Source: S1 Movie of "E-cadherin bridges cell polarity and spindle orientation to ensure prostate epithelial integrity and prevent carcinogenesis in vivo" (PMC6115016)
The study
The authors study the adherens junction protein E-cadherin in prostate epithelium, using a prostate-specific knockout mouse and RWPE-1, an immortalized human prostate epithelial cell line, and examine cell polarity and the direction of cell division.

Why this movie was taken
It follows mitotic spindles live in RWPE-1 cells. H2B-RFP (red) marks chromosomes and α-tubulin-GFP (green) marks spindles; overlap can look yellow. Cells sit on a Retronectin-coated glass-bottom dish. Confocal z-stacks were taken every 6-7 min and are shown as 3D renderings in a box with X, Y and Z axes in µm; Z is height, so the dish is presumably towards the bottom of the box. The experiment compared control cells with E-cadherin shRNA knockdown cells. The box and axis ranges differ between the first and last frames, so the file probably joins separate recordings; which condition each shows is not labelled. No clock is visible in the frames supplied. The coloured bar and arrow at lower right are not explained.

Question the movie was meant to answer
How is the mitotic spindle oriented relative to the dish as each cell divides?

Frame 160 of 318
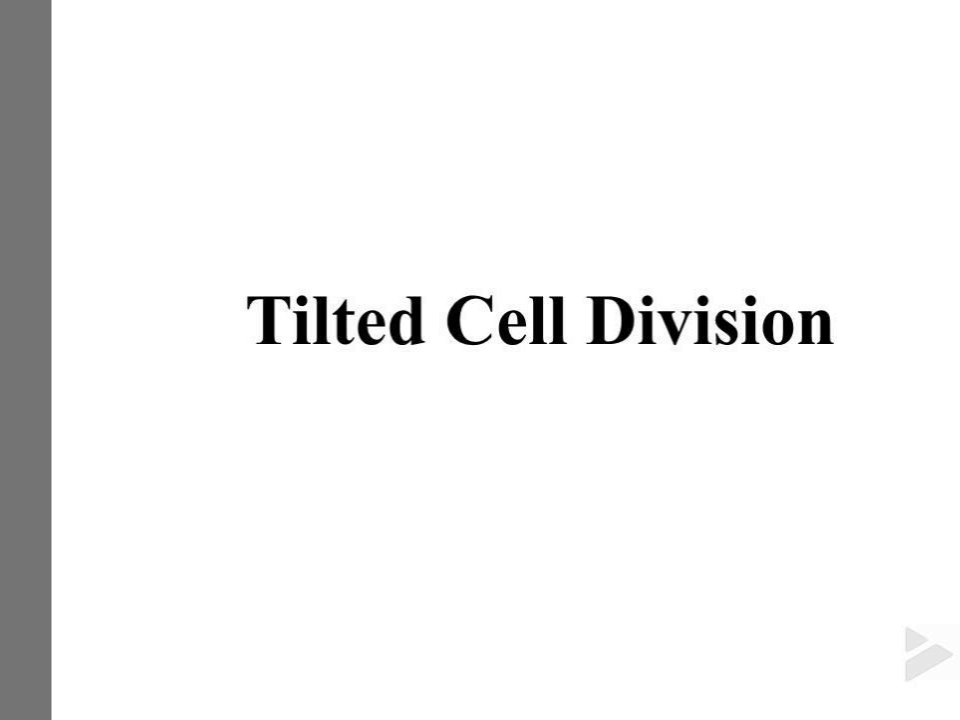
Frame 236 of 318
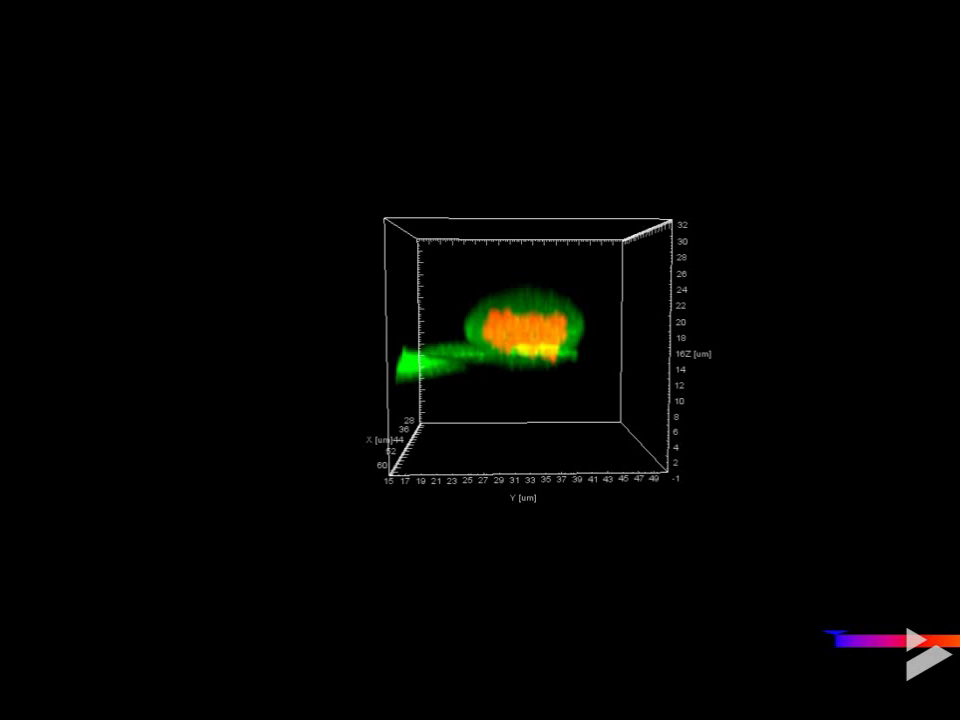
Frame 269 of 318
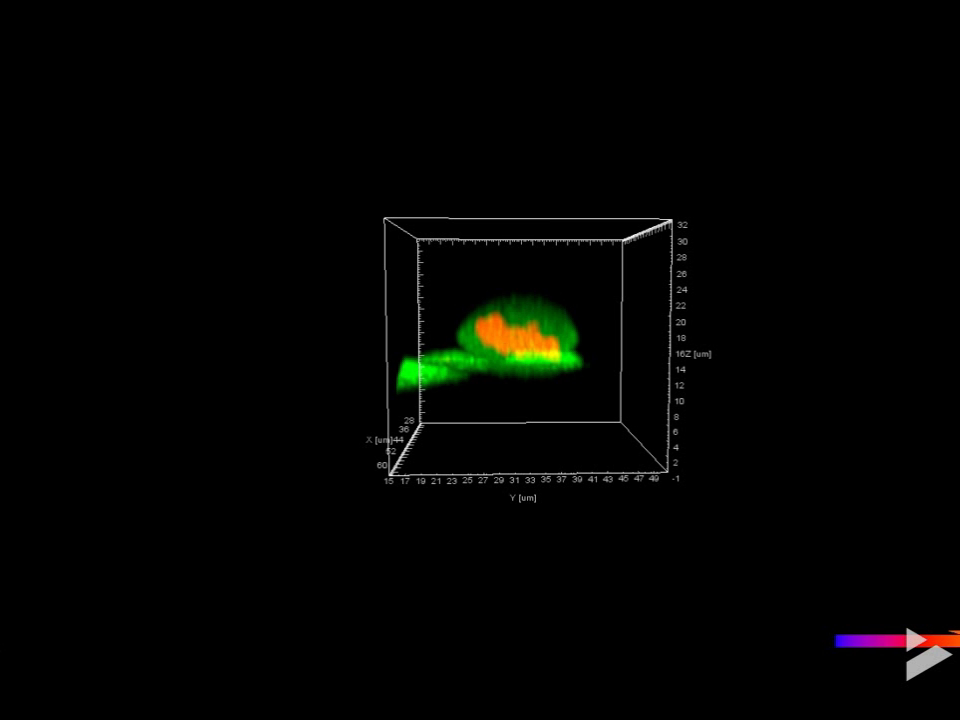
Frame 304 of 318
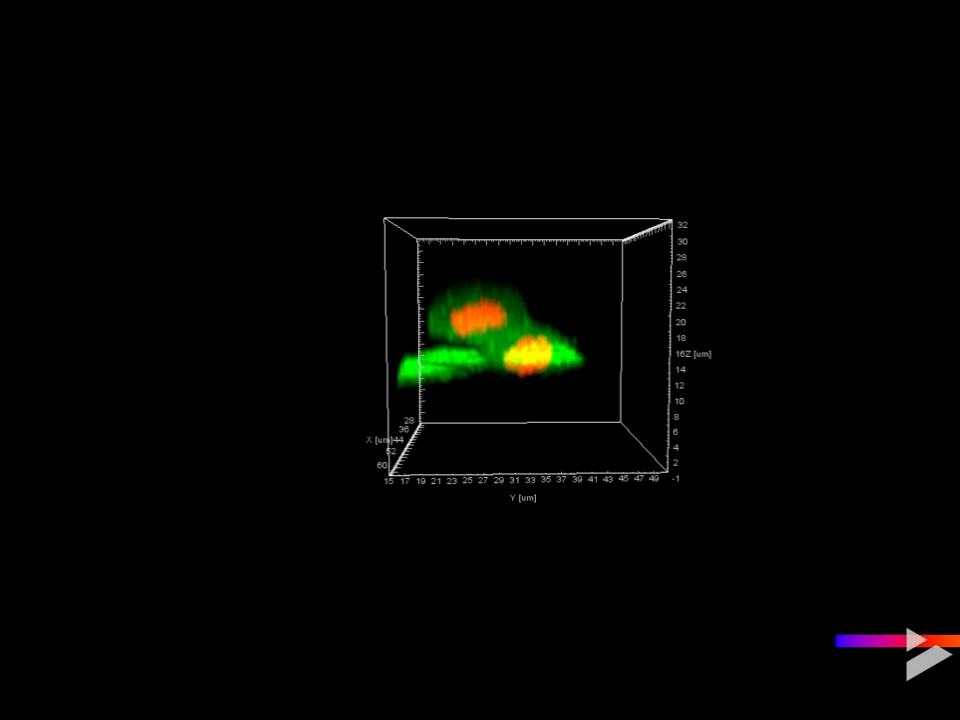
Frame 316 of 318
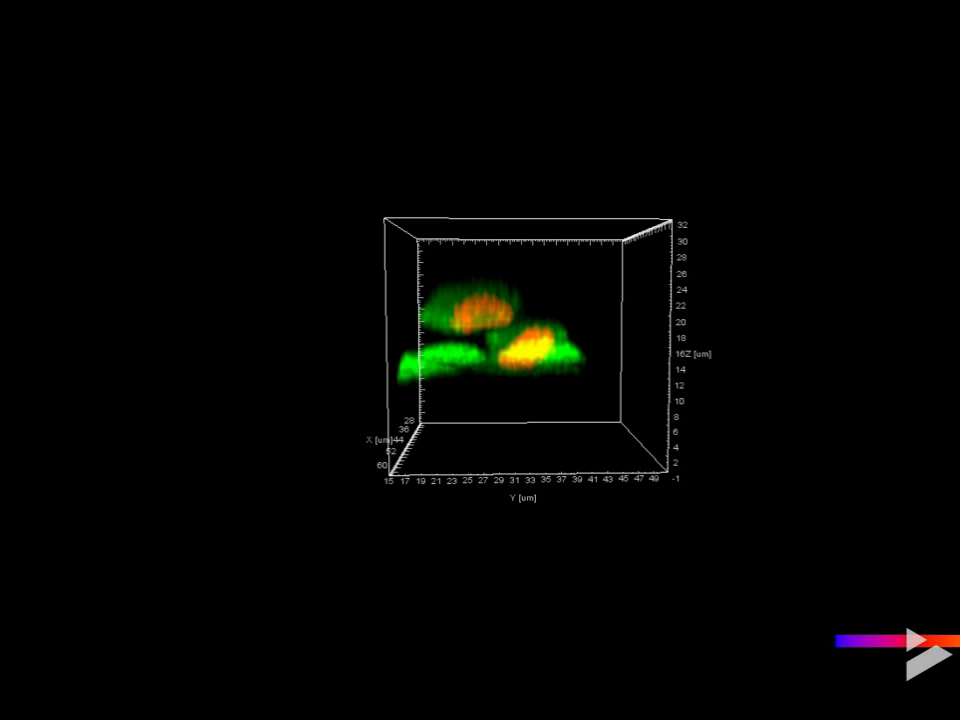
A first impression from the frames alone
Chromatid sets keep the last plate's lean while the line joining them lies far from perpendicular: shear, not rigid spindle rotation. Seen: the final plate (302) leans about 15° upward away from the neighbour's process. One stack later both H2B sets still lean the same way by a similar amount, yet the line joining them is only about 35-40° from the dish, where a perpendicular axis would be near 75°. At 309 the axis steepens to about 53° and is closer to perpendicular to the sets, then it falls away again at 316. Established: rotating an intact spindle turns the chromatid sets together with the axis. Inference: the spindle may have kept its steep orientation while the two half-cells slid past each other, so final daughter position would come partly from post-anaphase cell mechanics and not only from metaphase orientation. This refines note 9, which proposed rotation of the elongating spindle. If common, scoring division angle from late-anaphase H2B positions would understate metaphase tilt.

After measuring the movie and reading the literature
Chromosome sets stop matching their joining line
In the one tilted division filmed, the separated chromosome sets kept roughly the slant of the plate they came from while the line joining them lay about 30-42 degrees from perpendicular to them, but the horizontal division in the same file also loses this alignment one stack later, so sliding of the cell halves cannot be told apart from rotation followed by settling of the sets.

The mismatch is real in the pixels, but its cause is not settled. The decisive tests, following spindle poles and sampling early anaphase, cannot be done on this file, and one control speaks against the first reader's argument.

What is seen, in 1 of 1 tilted division: the plate rocks through about -8, +6 and +17 deg in the last stacks before anaphase, so its normal is about 73 deg from the dish. One stack later the upper set leans 12-13 deg and the lower about 20-23, but the line joining them is only 36 deg from the dish. The sets are 30-42 deg from perpendicular to it. At 309 the gap narrows to 9-25 deg, and at 316 it is 24-47.

The measure works on a matched case: in the horizontal division's first anaphase stack the sets are within 3-7 deg of perpendicular. But in the next stack they are 37-63 deg off, and from 98 onward 83-90 deg off, lying flat, while their joining line hardly moves. So by the second stack 2 of 2 divisions have lost the match, and set lean is a short-lived record of spindle angle. A spindle that rotated in the missed minutes, followed by sets settling towards the dish, remains possible (about 30%).

I still slightly favour displacement of the upper half-cell (about 45%). At 304 the sets are bright and compact, as in the matched horizontal anaphase, and the lower set later becomes steeper rather than flatter. The sideways movement belongs almost wholly to the upper set, about 5 um against 0.6; this rules out symmetric shear but is equally compatible with rotation.

Axial blur would act in the wrong direction and round discs cannot mimic the effect. Elongated sets far apart in the unseen direction could, in up to 9% of simulated cases. The z-scale check is weak because depth in the box is unknown. Drift is small.

The paper prints 31, 42 and 21 deg for three stages in Fig 5D but does not compare set lean with the joining line, and its tables are not paired by cell. Its tilted class spans 15-75 deg, so this cell's class does not change. Telophase correction in mouse epidermis (PMC6959978) is the nearest known result. What is left is a single illustrative cell and a caution about stage when scoring angles from H2B; cause, and any link to E-cadherin, are untested.

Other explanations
1. Rotation of the elongating spindle in the missed interval, then settling of the sets towards the dish plane (about 30%). FOR: 1 of 1 horizontal division shows sets losing perpendicularity within one stack and lying flat by 98; a lean of 12-23 deg could be that process. AGAINST: sets still bright and compact at 304; both must land near the plate's lean; the lower set becomes steeper, not flatter, afterwards (20-23 -> 28-30).

2. Elongated sets with a large hidden separation in X (about 10%). Truly perpendicular sets give the observed lean in 0-9% of simulated cases, only at aspect >=1.7 with separation up to 12-14 um; the upper set's aspect is 1.7-1.9, so this is not excluded. Round discs never do it.

3. Optics, z-scale, drift or slow z-scan (about 15% together). Axial blur has the wrong sign; lateral blur of 1.5 um brings the lean only to about 32 deg. A z-scale error would have to be 1.8-2.5-fold. My size comparison (horizontal plate 82 px high, tilted plate about 87 px long) is weak: depth in the box is unknown, so it tolerates roughly 0.7-1.7-fold and comes from another recording. Drift is small. Scan-time shear is not testable, as stack time is not given.

4. Continued plate rotation before anaphase: about -8, +6, +17 deg over the last three stacks. Could explain part of the line's change, not the mismatch.

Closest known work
Nearest, PMC6959978 (Lough 2019, opened): mouse epidermis, H2B and membrane imaged every 5 min; oblique anaphase angles change in telophase according to the upper daughter's basal contact and alpha-catenin/vinculin/afadin. Same: daughter axis moves after anaphase, linked to the upper cell's contact. Differs: living tissue, many divisions, one division axis. Left as new here: only that, in 1 division, set lean and joining line visibly disagree; not found in the passages read.

PMC7394549 (opened): C. elegans spindle skew during cytokinesis (about 21 deg mean in early AB lineage), half-cell flows or constrained elongation. Same idea of half-cells repositioning daughters; differs in that spindle poles were measured and the spindle follows the cell.

PMC4958339 (opened): fly wing disc spindle angles vary before anaphase and do not predict division orientation; similar staging caution, earlier stage.

PMC5216124 (opened): E-cadherin/LGN orientation in MDCK at late metaphase and anaphase; no sliding in passages read.

PMC4557309 (opened; only abstract matched): central spindle must be flexible.

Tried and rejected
Axial blur, and projection of round discs, as sole causes. Stage drift. Threshold >=160 fits at 309/316. Resolving poles in green (diffuse). My earlier statement that plate sizes rule out a z-scale error is withdrawn to 'weak evidence'. Symmetric shear of two halves: the sideways movement is nearly all in the upper set. A change in the authors' class: none.

